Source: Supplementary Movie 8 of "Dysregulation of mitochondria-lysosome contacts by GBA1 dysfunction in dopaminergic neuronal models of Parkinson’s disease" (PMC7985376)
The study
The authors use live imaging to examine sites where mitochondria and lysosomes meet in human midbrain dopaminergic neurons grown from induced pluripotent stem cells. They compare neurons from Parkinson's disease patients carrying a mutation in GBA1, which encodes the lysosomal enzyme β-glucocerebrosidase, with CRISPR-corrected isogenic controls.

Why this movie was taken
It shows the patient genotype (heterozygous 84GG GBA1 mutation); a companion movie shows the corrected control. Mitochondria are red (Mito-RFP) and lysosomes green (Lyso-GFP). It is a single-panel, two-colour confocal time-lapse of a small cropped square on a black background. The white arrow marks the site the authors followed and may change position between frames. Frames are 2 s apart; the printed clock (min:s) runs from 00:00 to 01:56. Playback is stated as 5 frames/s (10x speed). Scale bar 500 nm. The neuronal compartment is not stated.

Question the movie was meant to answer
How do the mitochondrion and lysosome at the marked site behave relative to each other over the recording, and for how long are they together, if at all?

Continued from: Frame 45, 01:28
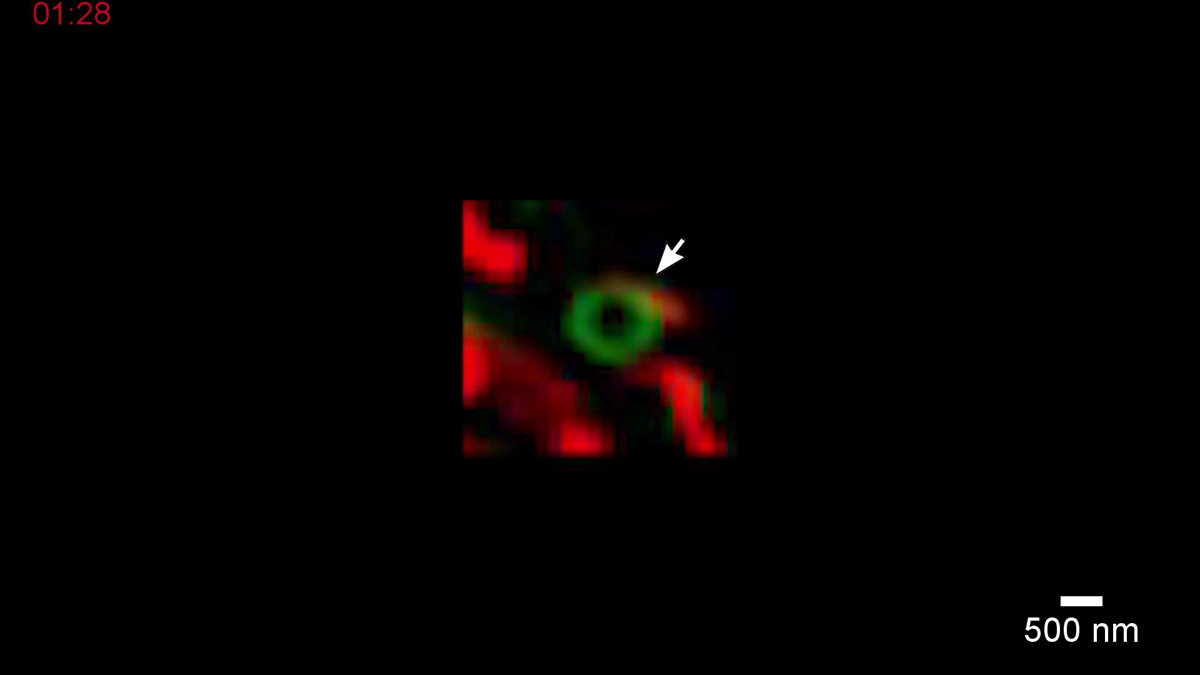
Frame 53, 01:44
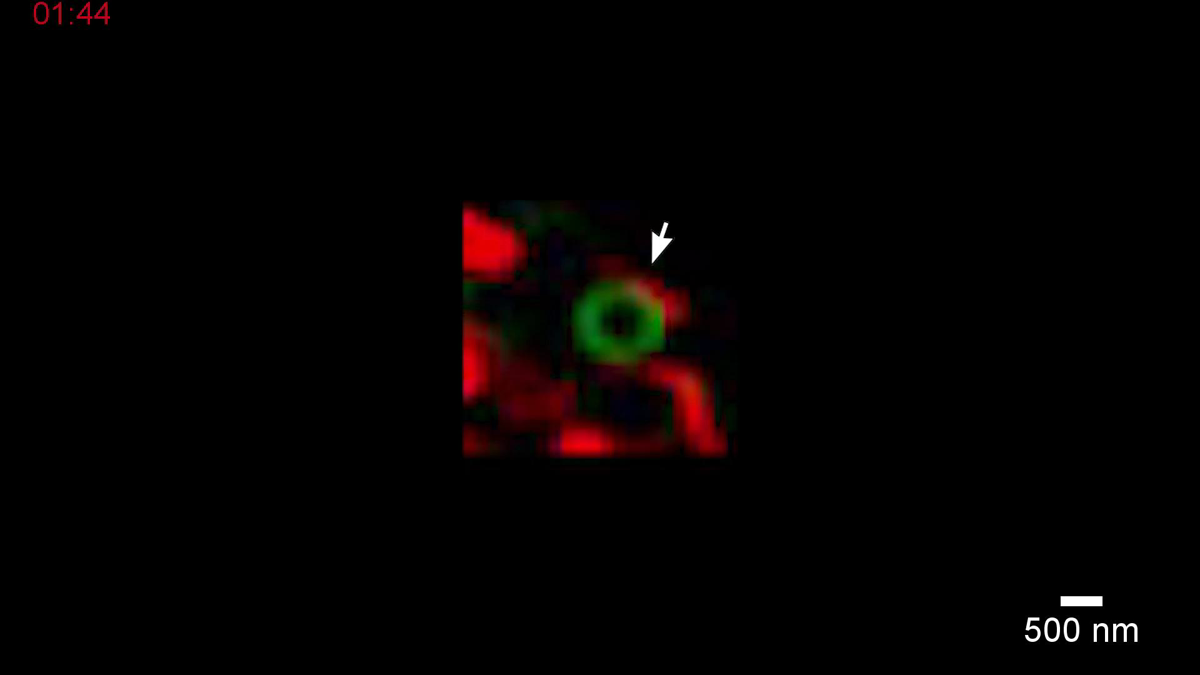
The lysosome keeps its contact with the arrowed mitochondrion, now for at least 104 s. The mitochondrion's cap and shoulder again form a nearly continuous crescent at 01:36-01:38, about 0.15 µm higher on the rim than before and with less signal overlap along the cap than at 01:28-01:34, so the upper part probably slid from over or under the lysosome to lie beside it. At 01:40-01:42 the lysosome dips about 0.13 µm toward the longer mitochondrion, whose bent end brightens at its lower rim at 01:40, then moves most of the way back by 01:44. The cap and shoulder both dim and lag behind, but the shoulder stays on the rim, again the most persistent point of attachment. Repeated return to the same partner fits a flexible tether, though confinement could do the same.

Beyond the opposite flank, another lysosome overlaps a mitochondrion strongly at 01:30 and 01:34, but its signal nearly disappears at 01:32 and again at 01:36. Such on-and-off signal is more likely a lysosome moving through focus or across the edge of the cropped field than repeated contact and release.

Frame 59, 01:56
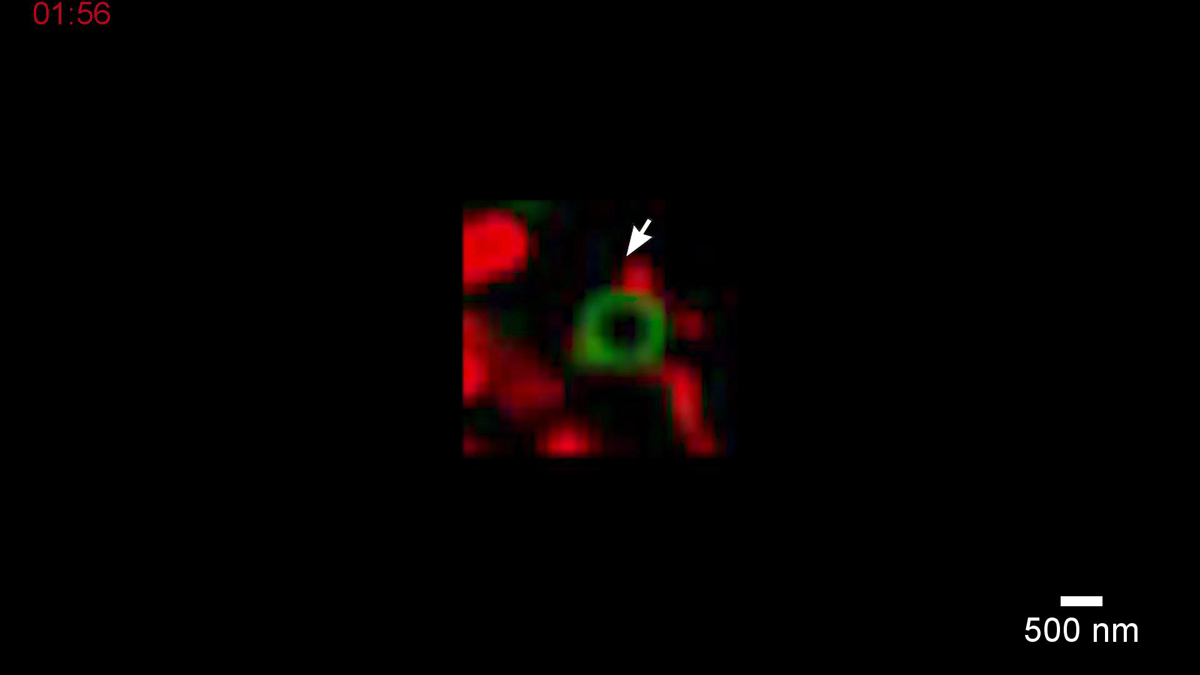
The lysosome ends the recording still touching Mito-RFP at the arrow, but the mitochondrial side has rearranged. At 01:48 a compact profile lies about 0.35 µm out from where the shoulder was, across a dark gap, while only thin, mixed signal remains on the cap. At 01:50 a bright profile sits on the upper shoulder and the outer piece is not distinct; from 01:52 both are visible. The shoulder may have swung out and back, with another mitochondrion then entering focus, or one part may have been released or cut by fission, which lysosome contacts mark in other cells. The profile on the rim climbs toward the top, and by 01:56 it projects beyond the rim as the lysosome moves about 0.18 µm away from it. A small profile also borders the opposite flank at 01:52-01:54.

A Lyso-GFP patch crosses the longer mitochondrion at 01:48, then lies at the lysosome's lower rim at 01:50, at its lower corner at 01:52 and just below it at 01:54, leaving an angular corner at 01:56. A small lysosome may be docking repeatedly, though a tubule is possible. In HeLa cells, most lysosome pairs untether without fusing (PMC9437119).

Lysosome and Mito-RFP at the arrow therefore stay together for at least 116 s, with neither start nor end captured, although partner identity is uncertain after 01:46. This fits prolonged tethering in patient neurons, but attributing it to GBA1 needs many contacts compared with corrected controls.

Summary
In other cells, protein tethers hold lysosomes and mitochondria about 10 nm apart, allowing exchange without fusion. GTP-bound Rab7 promotes tethering, and release follows when mitochondrial Fis1 recruits TBC1D15 to drive GTP hydrolysis (PMC11772484). None of these proteins is labelled here.

In this patient neuron, a lysosome about 1 µm across already touches mitochondria at 00:00. The arrowed mitochondrion follows its rim as a crescent, parts of which fade and return (00:20-00:26, 00:48-00:50), probably by tilting or leaving focus. A neighbour on the opposite flank disappears by 00:30, while the longer mitochondrion below approaches and withdraws repeatedly, pressing a bright lobe on the lower rim at 01:14-01:16. The contact place slides about 0.15 µm up the rim by 01:12, slips back by 01:16, and climbs again from 01:36. At 01:22-01:26 the lysosome moves about 0.4 µm from the cap, which stays behind and barely touches it if at all, but the shoulder keeps contact and the crescent re-forms by 01:28. At 01:48 a profile stands clear of the shoulder and only thin signal remains on the cap; from 01:50 a bright profile is back on the upper rim, where it stays to 01:56. Tethering fits this persistence, but crowding could contribute.

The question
The movie answers this partly. The lysosome borders Mito-RFP near the arrow in every frame, so the pair appears to stay together for at least 116 s. Neither formation nor final separation is recorded. Frames 00:00, 00:26, 00:40 and 01:12 show the persistent border, and 01:22-01:28 shows it surviving the largest excursion. The two organelles shift and slide against each other rather than travelling as a unit. In the companion control movie the arrow becomes an open outline at 01:16, as the lysosome moves off, apparently marking separation; here it stays solid to the end.

The last 8 s are least certain: the profile at the arrow at 01:56 may be the same mitochondrion, a fragment or another one. Light microscopy cannot prove tethering. Stable contacts elsewhere average about 60 s but can last up to 13 min (PMC11772484), so one patient contact cannot establish a GBA1 effect.

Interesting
First, the contact place moves around the lysosome while contact persists, briefly by 01:12 and more lastingly from 01:36 to 01:56. Tethers may slide or renew, rather than fix one spot. I am moderately sure of the movement to 01:46, less sure afterwards because the partner may have changed, and unsure of the mechanism. Fast volumetric super-resolution imaging with a split-GFP or FRET contact reporter could test it, preferably with a reversible reporter that does not itself prolong contacts.

Second, the arrowed mitochondrion may divide at the contact around 01:48, leaving one piece on the rim and another beside it. Confidence is low, because the outer piece is not distinct at 01:50, earlier gaps closed again and a link could be out of focus. Labelled Drp1, with photoactivation of matrix GFP in one piece, would test whether the matrix is still continuous.

Third, a Lyso-GFP patch appears at or near the lysosome's lower rim from 01:50 to 01:56, lying just below it at 01:54 and leaving an angular corner at the end; a similar swelling at 00:42 was gone by 00:44. A small lysosome may be docking and leaving, or a tubule may be forming; fusion is less likely but not excluded. I am fairly sure of the shape, unsure of its cause. Two-colour lumenal dextran mixing would test fusion; longer volumetric imaging would reveal a tubule.

